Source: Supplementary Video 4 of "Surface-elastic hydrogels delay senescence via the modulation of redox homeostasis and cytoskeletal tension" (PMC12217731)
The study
The authors grow primary human bone marrow-derived mesenchymal stem cells (MSCs) on rigid tissue culture dishes or on gelatin gels of different surface elasticity (soft 3–5 kPa, moderate, hard 20–40 kPa, or soft-to-moderate-to-hard in sequence), and test how the substrate affects senescence and cell function.

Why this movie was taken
It appears to be one of the cell motility recordings. For the gel experiment, MSCs were serially passaged on one substrate, then reseeded on a tissue culture dish for two days before filming. The caption and frames do not say which substrate history or passage this movie shows. It is a single phase-contrast field with no fluorescent marker. Coloured numbers and lines are manual tracks of the nucleus centres of individual cells (MTrackJ in Fiji); colours only tell cells apart. The methods state 15-min intervals for 18 h; no clock or scale bar is visible in the frames supplied.

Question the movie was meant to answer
How far and how fast do individual MSCs move under this culture condition?

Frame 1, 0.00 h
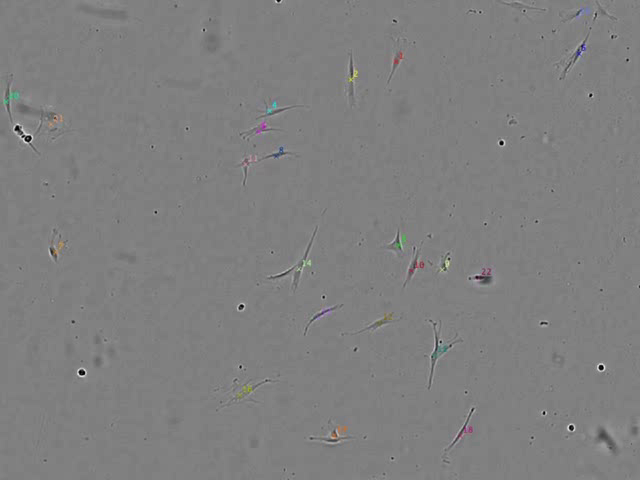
These bone marrow MSCs are attached, spread and ready to crawl on rigid plastic, at such low density that most have open dish around them. A mesenchymal cell like this normally moves by polymerising actin to push out a protrusion, anchoring it through integrin adhesions, then using myosin II contraction to drag the nucleus and body forward and peel off the rear. Speed depends on how well adhesion turnover keeps pace with contraction. In other work, senescent MSCs tend to be large, flat, rich in stress fibres and slow. Here every cell is filmed on the same plastic, so any difference between gel histories would reflect a lasting change in the cells.

Most cells are slender spindles, such as 10 and 18, a polarised form suited to crawling along the long axis. Others, such as 14 and 16, extend several processes in competing directions, so they have probably not settled on one front. Cells 8 and 11 nearly touch at their tips, but elsewhere contact should constrain movement little. Few look broadly flattened, although shape alone cannot establish senescence or substrate history. The nuclear marks are only starting points, and a single frame cannot show which end of a spindle leads.

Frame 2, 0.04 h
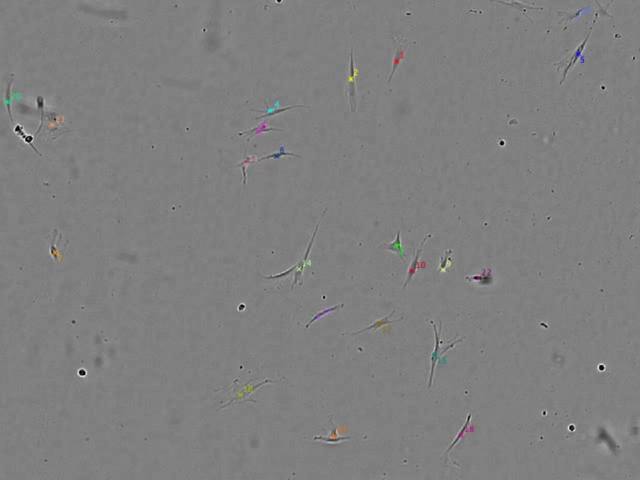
The cells are remodelling their protrusions while their bodies stay put, the exploratory part of the crawling cycle. Nuclear marks, including those of 2, 5 and 10, barely shift. Cell 10 gives the clearest sign of a front: its upper process, previously a thick arm with a faint thread beyond it, is now more continuous and reaches a nearby speck, while its nucleus and lower tip hold still. Actin assembly has probably pushed this arm out and new integrin adhesions are securing it, though thickening of an existing thin extension would look similar. Myosin pulling has not yet carried the nucleus along. Cell 9 rearranges the short processes at its upper end, and the lower tail of cell 1 may have shortened slightly.

If the frames are really 15 min apart, as the methods state, the 0.04 h label understates the interval and would inflate any speed. A single step cannot tell slow cells from those about to move.

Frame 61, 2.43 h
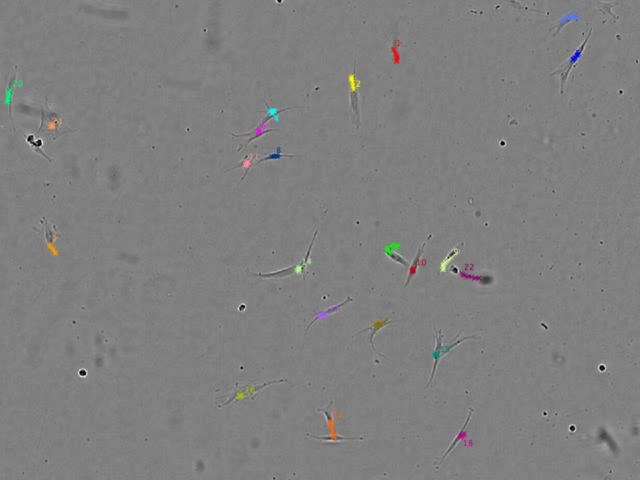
The population is separating into cells that move their nuclei and cells that only reshape. Cell 22 travels furthest, along a nearly straight path toward cell 9, and its compact body probably carries little adhesion to break. Cell 2 now shows its front: its lower end advances, the nucleus follows and the upper tail shortens, the coordinated extension, contraction and rear release of mesenchymal crawling.

The orange-tracked cell above 18's level moves its nucleus away from a thin transverse process, which may be its own anchored extension or a second cell. The cell left of 10 elongates, then hooks its path while its opposite end reaches 10. At the far left, one compact cell contracts briefly, re-extends several processes and moves toward them.

Cell 14 loses its lower process but its nucleus hardly shifts, probably because its remaining arms pull against each other. Cell 10 also stays put, so its upper process cannot be called a front as I suggested earlier.

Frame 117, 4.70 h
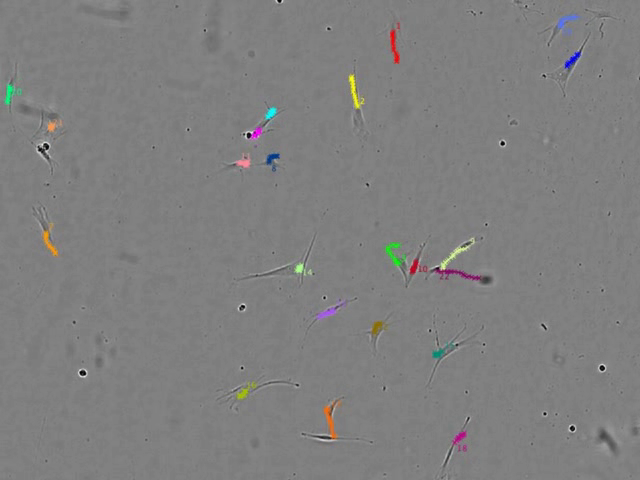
Directional persistence now separates the travellers from the static cells, and one cell stops crawling altogether. Cell 6 pulls in its long processes between 4.18 and 4.42 h and is a compact, refractile body beside its track by 4.70 h. Cortical contraction as adhesions let go would do this; mitotic entry and partial detachment both work this way in other cells (PMC10165398) and look alike at this stage.

Cell 2 keeps the same front, which has fanned out while the nucleus advances toward it, consistent with a broad actin-driven lamella and steady rear release. Cell 1 persists upward, and the far-left compact cell follows its long upper processes.

Cell 22 continues past the spot cell 9 has vacated, now stretching into a thin spindle. Cell 9 was already leaving before 22 arrived, so contact repulsion is not required. The hooked cell left of 10 pulls its nucleus toward their meeting tips, while 10 barely moves.

Cells 14 and 16 lengthen an arm without moving their nuclei far, probably because opposing adhesions balance traction; 14 has also regrown a lower process. Cell 8 shortens and turns. The transverse structure that cell 17 left behind stays put and lengthens around its own thicker middle, so it is more likely a second cell.

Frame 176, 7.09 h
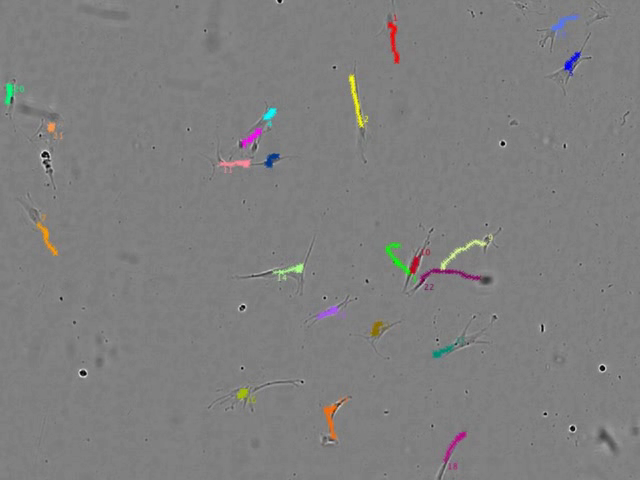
Three rounded cells now give way to pairs of bodies, so part of this population is probably dividing while its neighbours crawl. Cell 6 respreads from about 5.15 h as two bodies, clearly separate by 6.12 h. The transverse cell rounds between 5.64 and 5.88 h, is a pair of touching round bodies by 6.12 h, then flattens as a small joined pair. Cell 20 rounds by 6.12 h and resolves into two bodies along its old axis by 7.09 h. Rounding and then pairing within about an hour or so fits mitosis better than simple adhesion loss, though chromosomes and a furrow are not resolved.

Several stalled cells have broken their symmetry, which fits a tug-of-war between opposing adhesions. Cell 18 withdraws its upper end and moves its nucleus down the opposite arm. Cell 15 loses its long lower process and advances toward its branched arms, so rear release probably freed it. Cell 14's nucleus slides into its longest arm though its other processes remain; 16 stays static. Cell 11 branches at its front and pulls away from 8.

Neighbours now matter more: 22 turns on nearing 10 and aligns beside it, probably by contact guidance, while the hooked cell's nucleus draws alongside 10. Cell 2 persists, but its fan narrows to a taper.

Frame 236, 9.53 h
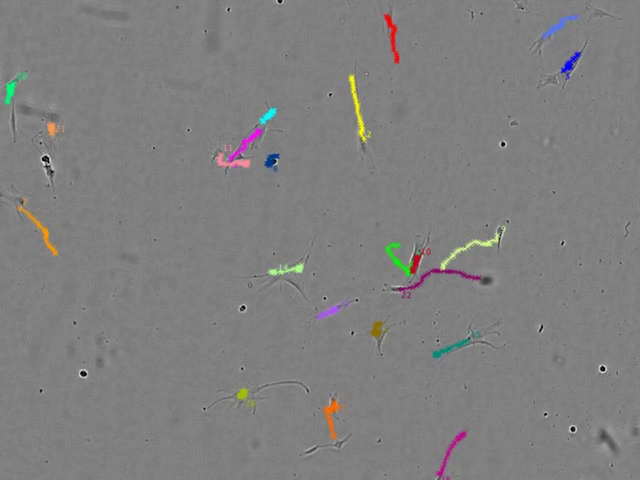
Cell 8 gives the sharpest change: after hours of barely moving its nucleus, it loses both long processes between 9.04 and 9.53 h and becomes a small round body. Release of its adhesions under cortical contraction would do this; mitotic entry or detachment are both possible until it divides, respreads or floats off.

The earlier pairs now behave like daughter cells. Cell 6's two bodies stay separate, and the untracked one spreads crosswise beside 11. The two halves of the transverse pair pull in opposite directions and are joined only by a thin bridge at 9.53 h, as daughters are before they finally separate. Cell 20's lower body stretches into a spindle while 20 itself heads up and away from it. Cell 17 rounds at 7.58 h, lengthens by 8.31 h and re-extends short processes, its outcome still hidden beneath its track.

Cell 22 leaves 10 along a new heading, so their alignment was transient. Cell 2 persists and fans out again. Cell 14 swings out a curved lower arm with little further nuclear advance, consistent with balanced traction. Cell 18 is leaving the field, which cuts its measured path short.

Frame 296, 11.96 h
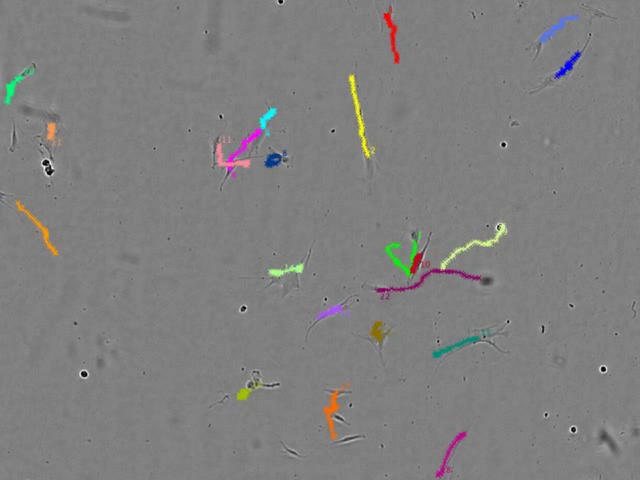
Cell 16 now gives the clearest division-like sequence. It collapses its long arms between 10.74 and 10.99 h into a round body with remnants beside it, stays round until 11.47 h and is two touching bodies by 11.72 h, which then send out processes. Earlier roundings end the same way. The transverse pair has lost its thin bridge by about 9.8 h and crawls apart as two spindles; a second body emerges beside 17; and 20's lower spindle stays behind as 20 moves off. All fit daughters respreading after mitosis, though no chromosomes or cleavage were seen.

Cell 9 rounds between 11.72 and 11.96 h, and whether it is dividing is open. Cell 8 did not float off: it puts out short processes at opposite ends, but its track hides whether it is one body or two.

The hooked cell slides along 10 and past its upper end, probably by contact guidance. Cell 11 turns sharply as its neighbour extends the opposite way. Cell 14 fills the space below its curved arm with a broad thin sheet by about 11 h, then draws the arm in. Its nucleus does not advance, so the new lamella probably does not yet bear enough traction.

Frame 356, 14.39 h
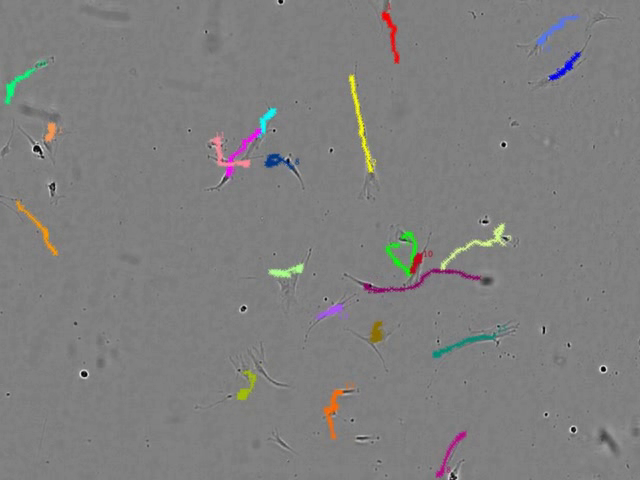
More rounded cells resolve into pairs, so division looks a commoner reason for rounding here than adhesion loss alone. Cell 9 lengthens at 12.45 h and gives way to two bodies by 12.93 h, which move apart. Cell 8 becomes a long spindle by 12.69 h, but its upper half then pulls back into a compact body of its own behind 8's nucleus by 14.39 h. This suggests two daughters that respread end to end, though their boundary is not resolved. Cell 16 puts out many arms beside a long new spindle, the other body of its pair. Cell 11 is round from 13.42 to 13.91 h and smaller by 14.39 h, its outcome unclear.

The dark, refractile bodies at the far left part between 12.45 and 12.93 h and trail processes, but they have been rounded since the start, so they are more likely poorly attached cells or debris carried by cells than fresh daughters.

The hooked cell curls back toward its earlier path, so its track length overstates its net displacement. Cell 2 keeps its direction behind a splayed front, probably because one lamella stays dominant. Cell 22 slows and turns its leading process. Cell 14 drives its broad lamella further down, yet its nucleus hardly moves, so protrusion alone is not moving it.

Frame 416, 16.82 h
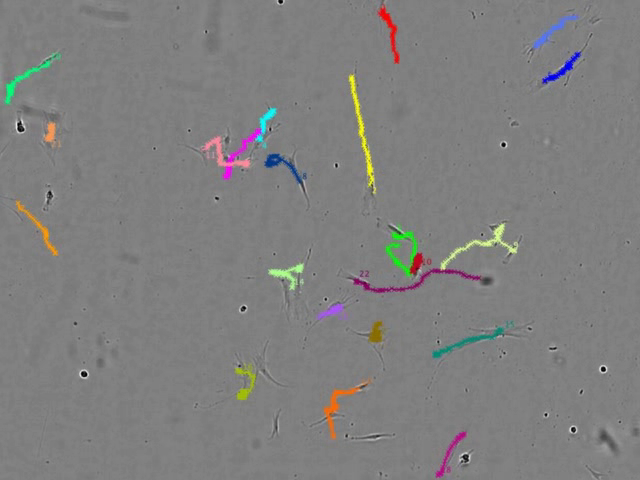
Rounding and pairing recur, which strengthens the case that this population is cycling while it crawls. Cell 11 has become two dark bodies on either side of its track by 14.88 h, and they move apart and grow processes. Cell 10, after hours of near stasis, rounds at 15.85 h and is two-lobed at 16.09 h, probably dividing. Cell 9's two bodies have respread and moved apart, as daughters would; its track follows only one.

Cell 6 is harder to read. It is a long spindle until 14.64 h, rounds by 14.88 h and leaves the end of its track. Two round bodies at 15.61 h lie back along its path, where its crosswise neighbour was, so they may be 6 and that neighbour rounded side by side, or a division of either. Because 6 probably divided near 5 h, and such cells averaged about a day per generation in another time-lapse study (PMC6447157), a second division would be early.

Cell 14's nucleus starts down into its lower lamella at about 15 h as the lamella splits into narrow arms, so its protrusion led by hours, probably until adhesion there could bear enough traction. Cell 8's nucleus moves down its lower arm while the body behind it spreads upward. Cell 2 keeps its course; cell 22 creeps behind a branched front. The hooked cell straightens into a spindle pointing away from 10.

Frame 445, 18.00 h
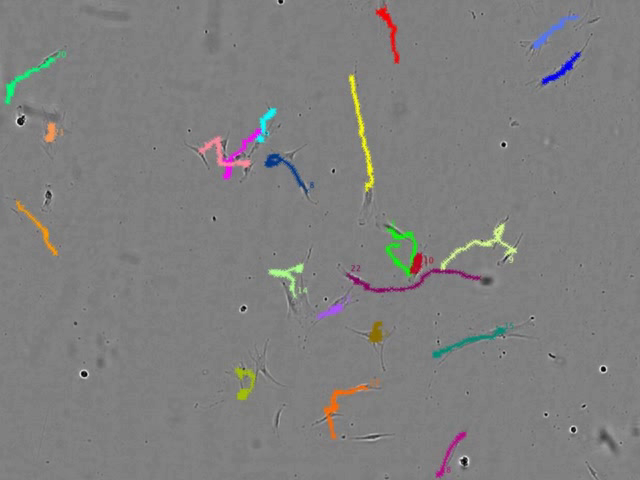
The cells end the recording much as they have behaved throughout: crawling is intermittent, and protrusion and nuclear advance often fall out of step. Cell 2, the most persistent traveller, lengthens and narrows its front while its nucleus stalls, so contraction is probably lagging behind extension. Cell 14 does the reverse, drawing its nucleus further down between its lower arms while its upper arm stays anchored. Cell 13 extends a process toward 22, then moves its nucleus that way, while 22 creeps on behind a narrowed front.

Cell 8's nucleus nears the bend of its lower tip, and the body behind it has pulled free by about 17.3 h with branched arms of its own, which makes division the best reading of 8's earlier rounding. A slender second body also appears beside cell 10 from about 17.1 h, again as a daughter would, although the track covers much of the cell.

Over 18 h, these MSCs range from persistent migrants to nearly static cells, and looping paths separate distance travelled from displacement. Repeated division-like events show that the population is probably not uniformly senescent, but neither they nor the mixed motility identify substrate history.

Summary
These sparse bone marrow MSCs crawl as separate mesenchymal cells. Actin-driven protrusions probably establish adhesions, myosin contraction brings the nucleus forward, and rear release completes the step. By 2.43 h the cells already differ: 22 moves quickly, 2 advances behind a stable front, and 10, 14 and 16 reshape with little nuclear movement, probably because opposing adhesions balance. Around 6–7 h some stalled cells polarise; cell 15 loses its long process and advances. Cell 14 waits longer: it has a broad lower lamella by about 11 h, but its nucleus starts down only at about 15 h. The hooked cell (3) reaches 10, moves along it, probably by contact guidance, and later loops back.

Rounding interrupts crawling from about 4.4 h, and most rounded cells give way to two bodies, probably by division: 6 near 5 h, the transverse cell at 6.1 h, 20 near 7 h, 17 near 8 h, 16 at 11.7 h, 9 by 12.9 h, 11 by 14.9 h, and less clearly 8 and 10. By 18 h, fast, slow and looping cells share one field. Adhesion and force were inferred, not seen.

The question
The movie answers this partly. The tracks show relative travel well, especially at 9.53, 14.39 and 18.00 h. Cell 22 goes furthest, its path roughly a quarter longer than cell 2's; it holds its early pace until about 13 h, then moves at about half that rate. Cell 2 is nearly straight and steady until it slows late. The hooked cell's path is similar in length to 2's, yet it ends near its start. Cells 10 and 13 gain little net distance. Without a scale bar, absolute distances and speeds cannot be given. The file holds 75 recorded images, about 18.5 h at the stated 15 min spacing. Cells leaving the field and probable divisions complicate individual tracks, since a track follows only one daughter. The paper's other four recordings also mix travelling and static cells, but none shows a condition label, so this movie cannot show any stiffness effect.

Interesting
First, about nine cells round and are replaced by two bodies, most clearly 16, 9 and the transverse cell. In another time-lapse study such cells averaged about a day per generation (PMC6447157), so this many divisions in 18 h would suit an actively cycling population and argue against uniform senescence. I am fairly confident for those three, less so for 8 and 10; a late round pair near cell 6's track is ambiguous. Live histone imaging would confirm mitosis and reveal whether it slows tracks.

Second, protrusion and nuclear advance separate by hours, as in 14. Maturing front adhesions or delayed rear release may limit speed. The delay is clear; its cause is a guess. Paxillin imaging with traction force microscopy, plus mild myosin inhibition, would test it.

Third, persistent, looping and nearly static cells coexist in one dish. This could reflect mixed senescence states, cell-cycle stage or chance polarity. In confining channels, highly motile MSCs were smaller, more proliferative and less senescent (PMC11538215), but here dividing cells include the nearly static 10 and 16. The variation is clear, its origin unknown. Longer tracking, followed by staining the same cells for senescence-associated β-galactosidase and p21, would separate these.

